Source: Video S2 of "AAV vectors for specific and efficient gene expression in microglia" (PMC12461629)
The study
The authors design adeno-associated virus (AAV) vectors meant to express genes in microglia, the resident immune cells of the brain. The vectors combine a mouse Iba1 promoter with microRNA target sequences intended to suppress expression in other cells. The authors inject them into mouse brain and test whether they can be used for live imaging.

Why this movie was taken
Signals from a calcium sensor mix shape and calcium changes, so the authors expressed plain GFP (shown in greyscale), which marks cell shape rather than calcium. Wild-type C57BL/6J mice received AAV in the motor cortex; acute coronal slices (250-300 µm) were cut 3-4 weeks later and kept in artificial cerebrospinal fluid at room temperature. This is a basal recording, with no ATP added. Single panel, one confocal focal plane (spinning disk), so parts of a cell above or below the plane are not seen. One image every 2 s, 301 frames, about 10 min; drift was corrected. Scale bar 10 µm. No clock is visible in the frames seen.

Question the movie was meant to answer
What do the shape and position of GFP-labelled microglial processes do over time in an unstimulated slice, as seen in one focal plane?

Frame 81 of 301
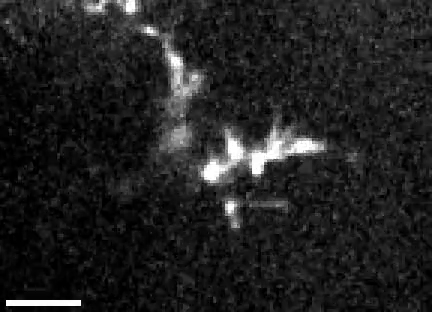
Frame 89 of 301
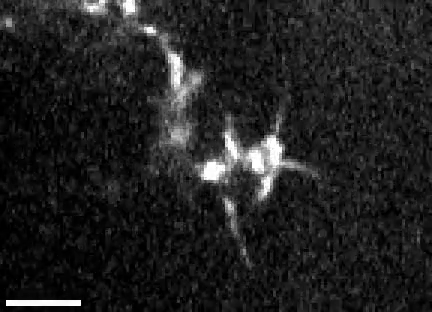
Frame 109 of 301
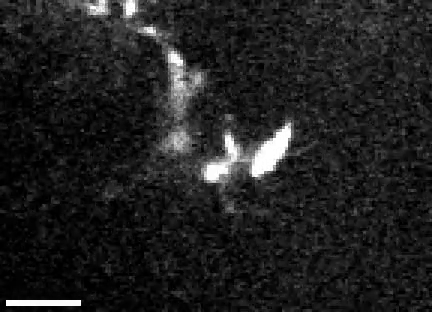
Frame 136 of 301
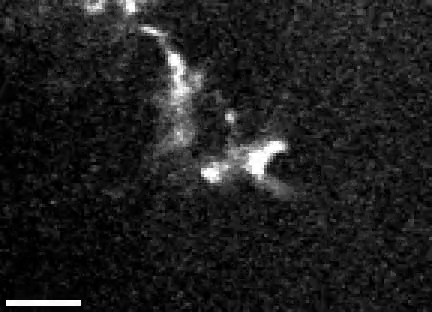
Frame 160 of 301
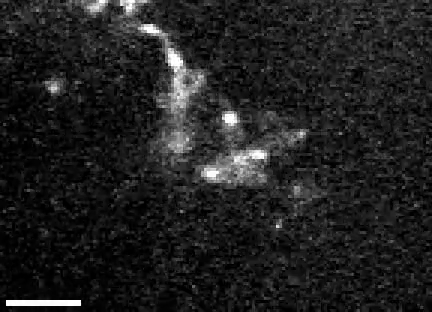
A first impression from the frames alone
Micrometre-thick and hair-thin processes change direction sideways within seconds, as if not hemmed in by neuropil. Frames: the long arm's outward branch at frame 81 is replaced by one folded back under the arm by frame 86. Between frames 257 and 258, one 2 s interval, the thread below the node goes from pointing down to a roughly 9 µm line pointing sideways, with its apparent tip displaced by about 5-6 µm. Established: actin-driven process extension runs at micrometres per minute, and intact neuropil leaves only very narrow extracellular gaps. Inference: growth cannot explain this, and a long thread should not sweep broadside through packed tissue. Either these processes lie in open fluid (slice surface, perivascular gap or damaged pocket), or one thread leaves the plane as another enters, or the plane is cutting a moving sheet. This affects whether the motion can be called surveillance of intact tissue.

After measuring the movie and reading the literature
Microglial threads swing sideways within seconds
In one microglial cell in a brain slice, a thicker branch and a thin thread were seen swinging sideways in three episodes of 6-12 seconds, resembling sweeping known from filopodia of other cells, but one focal plane cannot show whether they move through intact tissue or open space, or what drives them.

What cannot be tested comes first: there are no fast volumes, no recording depth, no label for the surrounding tissue and no actin marker. Cause and surroundings therefore stay open.

Microglia are usually described as surveying by extending and retracting processes. In this GFP movie of an unstimulated cortical slice, a branch and a thread of one cell also swing sideways, in three clear episodes. The arm's outward branch passes through 10, 25, 55 and 70 degrees in frames 81-84, then appears folded at 90-100 degrees by 86. The first reader saw a replacement; the intervening frames show a swing. The thread below the node turns from 80 to 45 degrees in frames 91-94, and from 80 to -5 degrees in frames 226-231, when it bends, its tip lags and it folds into a short bar. Drift is at most 0.055 um per frame. The reader's 257-258 example is near the noise limit and already oblique beforehand.

Some measurements go against a simple rigid swing. The arm dims at frame 85 and changes length and width; the end of the first thread swing, frames 95-97, is uncertain; 5 of 87 thread steps are jumps of 40 degrees or more. The shuffle test is inflated by long periods at one angle. Some out-of-plane movement is therefore likely.

One of three other movies suggests repetition, in one process with several lobes between which the tracker can jump. The projection movies show thick lobes reorienting, but are too slow for threads.

The reader is right that growth along the thread does not explain the motion, but open fluid or an illusion is not the only alternative. Still threads crossing in turn would skip intermediate angles. A plane cutting a moving sheet is about as likely as a swinging rod for the thick arm, because flaps and cups appear in the projections. For the thread, the simplest account is known filopodial sweeping: filopodia of other cells rotate, sweep and buckle, usually much more slowly, though 1.2 rad/s is cited for macrophages. The arm's fastest step is 0.26 rad/s. Actin twist here is untested. Doubt about calling this surveillance of intact tissue is fair but unproven either way.

The paper shows this movie in Figure S5A at 120 s spacing, circles the region as strongly motile and warns about single planes, without describing swings in the passages read. What remains new is the setting, a microglial thread in a cortical slice, and the key microglial filopodia paper could not be read. I rate it a new case of a known kind. Volumes every second, with dye in the extracellular space and at several depths, would settle it.

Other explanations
1. Separate still threads alternately crossing the plane: predicts fixed angles without intermediates. Against: the three runs and the bent thread. For: jumps such as 202-203 and the arm's dimming at 85. About 0.15 as the main explanation for the thread, and possible for single steps.
2. The plane cuts a moving sheet or ruffle: a tilting sheet also gives intermediate angles. For the arm: broad textured forms at frames 86-91, varying width and length, flap- and cup-like lobes in projections. About 0.45 for the arm, 0.2 for the thread.
3. Open fluid, slice surface, perivascular gap or damage permits the swing: compatible with either of the above. The swept fan has no obvious gap, and labelled structure covers 211 of 261 um2 at some time, but that includes broad lobes and noise (6.7% of empty pixels ever crossed threshold) and does not discriminate. No depth is given. About 0.5, undetermined.
4. Drift: excluded. Noise: excluded for the counted swings, partly applies to 257-258.

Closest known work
Nearest, opened: PMC8960877, filopodia of several cell types on glass and in collagen rotate, sweep, buckle and coil by actin twist, and it cites Zidovska and Sackmann 2011 for macrophage filopodia sweeping at 1.2 rad/s. What is left as new is only the setting: a microglial thread in a cortical slice, one cell clearly.
Opened: PMC7982483, review; describes microglial filopodia (Bernier et al. 2019) as extending and retracting; the acute-slice rows read sample every 25 s or slower where an interval is given. Bernier itself was not found by search and not read, so it could contain this.
Opened by keyword: PMC12157537, no passage on sweeping; PMC8806189, Mueller glia scored by extension and retraction about every 2 min.
Not opened: PMC5736583 (growth-cone filopodia rotate), PMC5783715, PMC8375126 (macrophage ruffles and filopodia by lattice light sheet).

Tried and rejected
Drift (rejected). Duplicate frames (none). A literal right-angle jump at 257-258 (not upheld). Alternating still threads as the whole explanation (disfavoured). Tissue openness from the occupancy map (inconclusive). Following threads in the projection movies (too slow). Automated thread length (unreliable because of gaps and overlap), so constant length is not claimed. The first angle tracker picked the overlying arm at -20 to -30 deg in frames 87-89; a narrower angle window was used in a check. Ten searches found no report of sweeping microglial threads, in titles and abstracts only.

